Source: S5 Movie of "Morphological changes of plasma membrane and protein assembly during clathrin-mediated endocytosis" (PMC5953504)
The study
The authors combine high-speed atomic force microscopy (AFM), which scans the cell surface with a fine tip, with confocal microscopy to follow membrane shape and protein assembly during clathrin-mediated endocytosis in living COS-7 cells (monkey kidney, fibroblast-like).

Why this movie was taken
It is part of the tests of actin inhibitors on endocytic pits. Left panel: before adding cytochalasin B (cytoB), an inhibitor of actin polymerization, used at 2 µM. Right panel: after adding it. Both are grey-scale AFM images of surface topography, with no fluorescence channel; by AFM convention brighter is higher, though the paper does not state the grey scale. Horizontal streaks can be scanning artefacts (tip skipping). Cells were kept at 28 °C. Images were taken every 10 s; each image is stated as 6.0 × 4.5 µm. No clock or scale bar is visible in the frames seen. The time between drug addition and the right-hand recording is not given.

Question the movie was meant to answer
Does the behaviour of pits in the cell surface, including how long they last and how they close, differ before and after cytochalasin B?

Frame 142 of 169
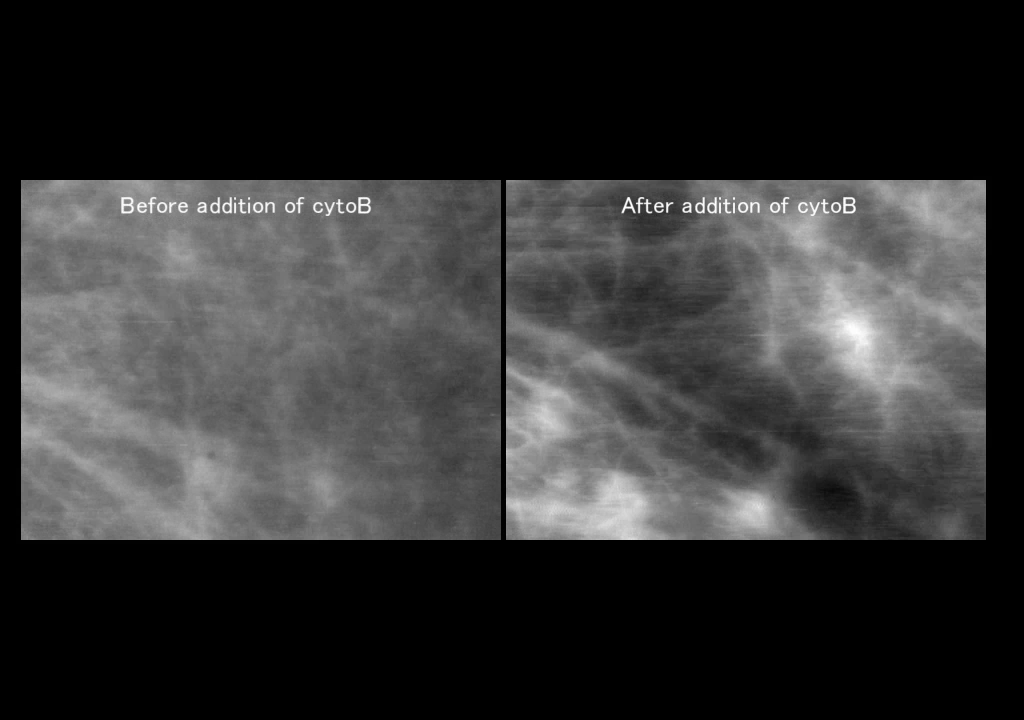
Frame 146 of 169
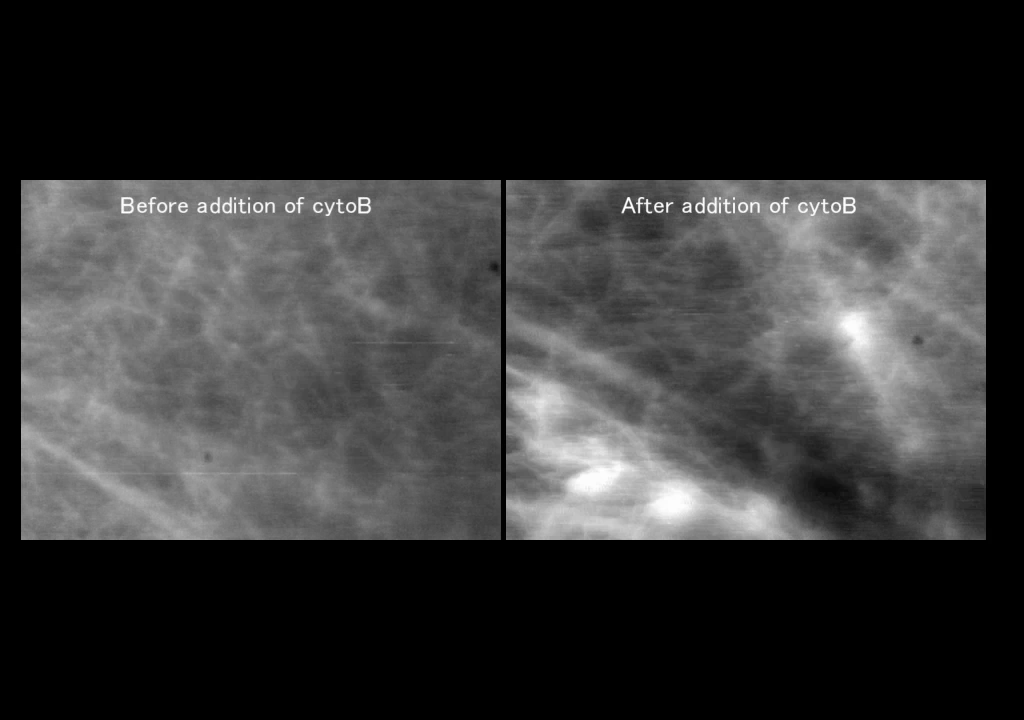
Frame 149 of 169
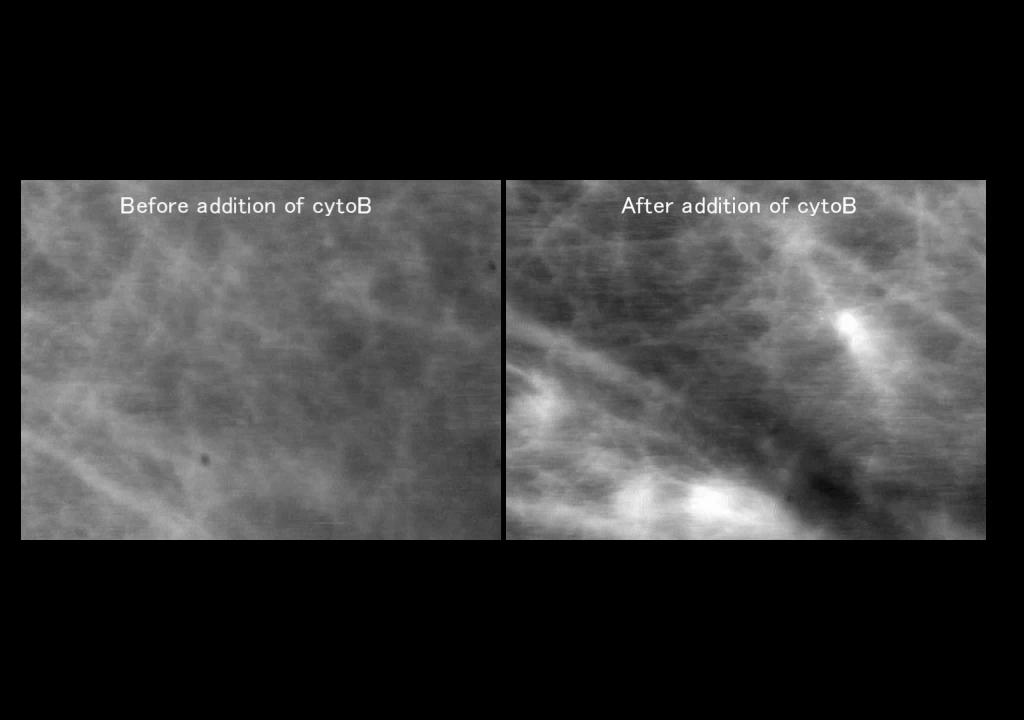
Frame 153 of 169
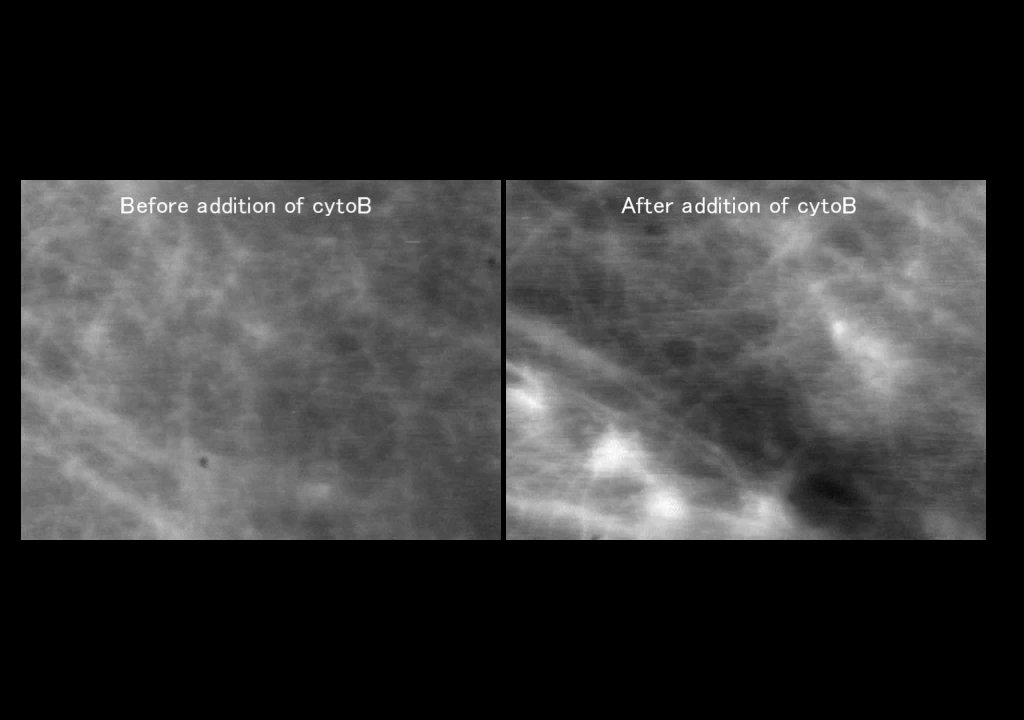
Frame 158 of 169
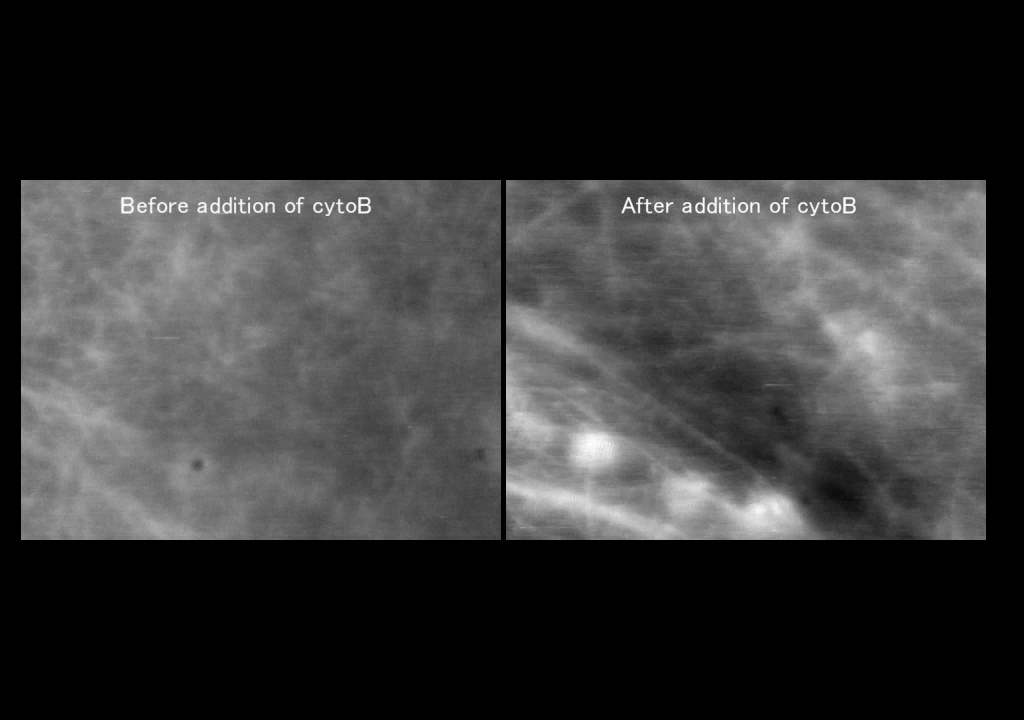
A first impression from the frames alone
A pit opens beside a just-capped site, lasts about 280 s and turns into a shallow ringed disc. Seen: a small pit appears within about 150 nm of the capped site, is narrow and dark in frames 149-158, then becomes wider, shallower and faintly rimmed in 164-169 without a cap. Known: endocytic hot spots and long-lived flat clathrin structures exist. Inference: hot-spot reuse followed by flattening or an abortive exit, a slow concentric closure, or a leaky seal.

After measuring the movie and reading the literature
One pit widens and shallows without closing
In one untreated monkey cell, a single small pit opened about 75-90 nm from a spot where another pit had just been covered over, stayed narrow for over a minute, then grew wider and about one third shallower, and was still open when the film ended.

Endocytic pits are dents in the cell surface that usually open, grow and shut, often under a small swelling, the cap. What this one pit means cannot be settled: the film has no clathrin or dynamin signal and no height scale, and it ends while the pit is open.

What is seen is clear. A narrow pit was followed for about three minutes and capped at frames 136-139. From frame 141 a new pit appeared about 75-90 nm away after drift correction and lasted to frame 169, about 280 s. In 149-157 its mouth was 89±6 nm at half depth; in 158-163, 110±5 nm at the same depth; in 166-169, 129±5 nm with depth down from 56 to 38 grey levels. The floor flattened. The pale rim was already there earlier, and 'shallow' means one third less deep.

The microscope is not fully cleared. A blunt tip narrows holes rather than widening them, texture did not soften, and another pit deepened in 163-165 while this one lost depth. But two edge pits vanished between frames 165 and 166, together with this pit's second drop.

It did not repeat. Of 127 tracks in S5 and five other movies, only this one widened and lost depth. Following 150 ended tracks gave three candidates, none clear and one unresolved. Test discs were found in most panels but only 8 of 40 times in one, so rarity is indicative. Of five re-opened pits, four kept their width and depth, so I drop any link between site reuse and this change.

The source already reports re-opening near the old spot and counts it before and after cytochalasin B (Figs 5, 7). It plots diameter, not depth over time, and no opened figure shows widening with loss of depth. Its dynamin-depleted pits narrow to a small aperture instead (Fig 8D), which does not favour a dynamin fault here. The nearest paper, PMC6593877, shows COS-7 pits with mutant dynamin widening and flattening until they dissolve. What is left as new is one milder, unfinished case in an untreated cell.

I commit to a stalled, re-opened pit beginning to open out at about 45%. Slow growth then uncapped closure (30%), a flattening caveola (12%) and a tip effect (10%) remain. It is a real but single event of a known kind.

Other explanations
1. Slow growth, then the first frames of an uncapped closure (30%). For: source says aperture grows with clathrin, growing phases reach 280 s, and Fig 2B-C and 7D show diameter still creeping up late. Against: in those plots the diameter falls over about 10-40 s at closure; here it stays wide for 4 frames after the drop. The file ends too soon to exclude it.

2. Caveola or other non-clathrin pit that flattens (12%). For: narrow, long-lived; source caveolae 80-120 nm and >400 s; flattening of caveolae under tension is known (abstracts). Against: the source measures edge to edge; the thresholded mouth here is 131-164 nm early and 177-190 nm late; it starts beside a capped pit.

3. Tip or feedback change (10%). For: two pits vanish at 165-166; bright flecks at the rim in 160, 165, 166. Against: widening starts near 157, before that step; another pit deepened in 163-165; texture does not soften. A small new pit at 167-169 had weak fits and is not proof of a sharp tip.

4. The old pit stayed under the swelling and re-emerged (3% as a full account). The source leaves re-formation, re-widening and re-fusion open. A leaky seal: untested.

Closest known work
Nearest: PMC6593877 (opened by passages). Same: live surface topography of COS-7 pits that widen and flatten until they dissolve, read as abortive, becoming flat clathrin lattices (Fig 2D-F; fibroblasts Fig 3C-D). Differs: mutant dynamin 2, lifetimes about 930-1930 s, far larger final width, outcome seen; pits in healthy cells vanished abruptly. Left as new: one partial, unfinished instance in an untreated cell, beside a just-capped site.
PMC5953504 (source, opened): re-opening, hot spots, capping; no widening with depth loss found.
PMC10393992 (opened by passages): same laboratory and method; asymmetric, symmetric, undetermined closing.
PMC2731173, PMC5511353 (abstracts only): plaques and flat lattices. PMC9700719, PMC5552771 (abstracts only): caveolar curvature and flattening.

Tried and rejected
My earlier idea that reused sites are more prone to abort: 1 of 5 re-opened pits, dropped. Blunt tip as cause of the wide mouth: wrong direction, no softening. Splice: none. Display rescaling: texture does not fall with depth. Repeats: none clear; the si-DNM2 pit with the larger late/early width ratio, 1.77 against 1.50 here, was deepening growth. Lower right-edge pit fits failed and were replaced by viewing. Clathrin not measured in S1/S3: no similar pit found there. Plaque and leaky seal: untestable here.

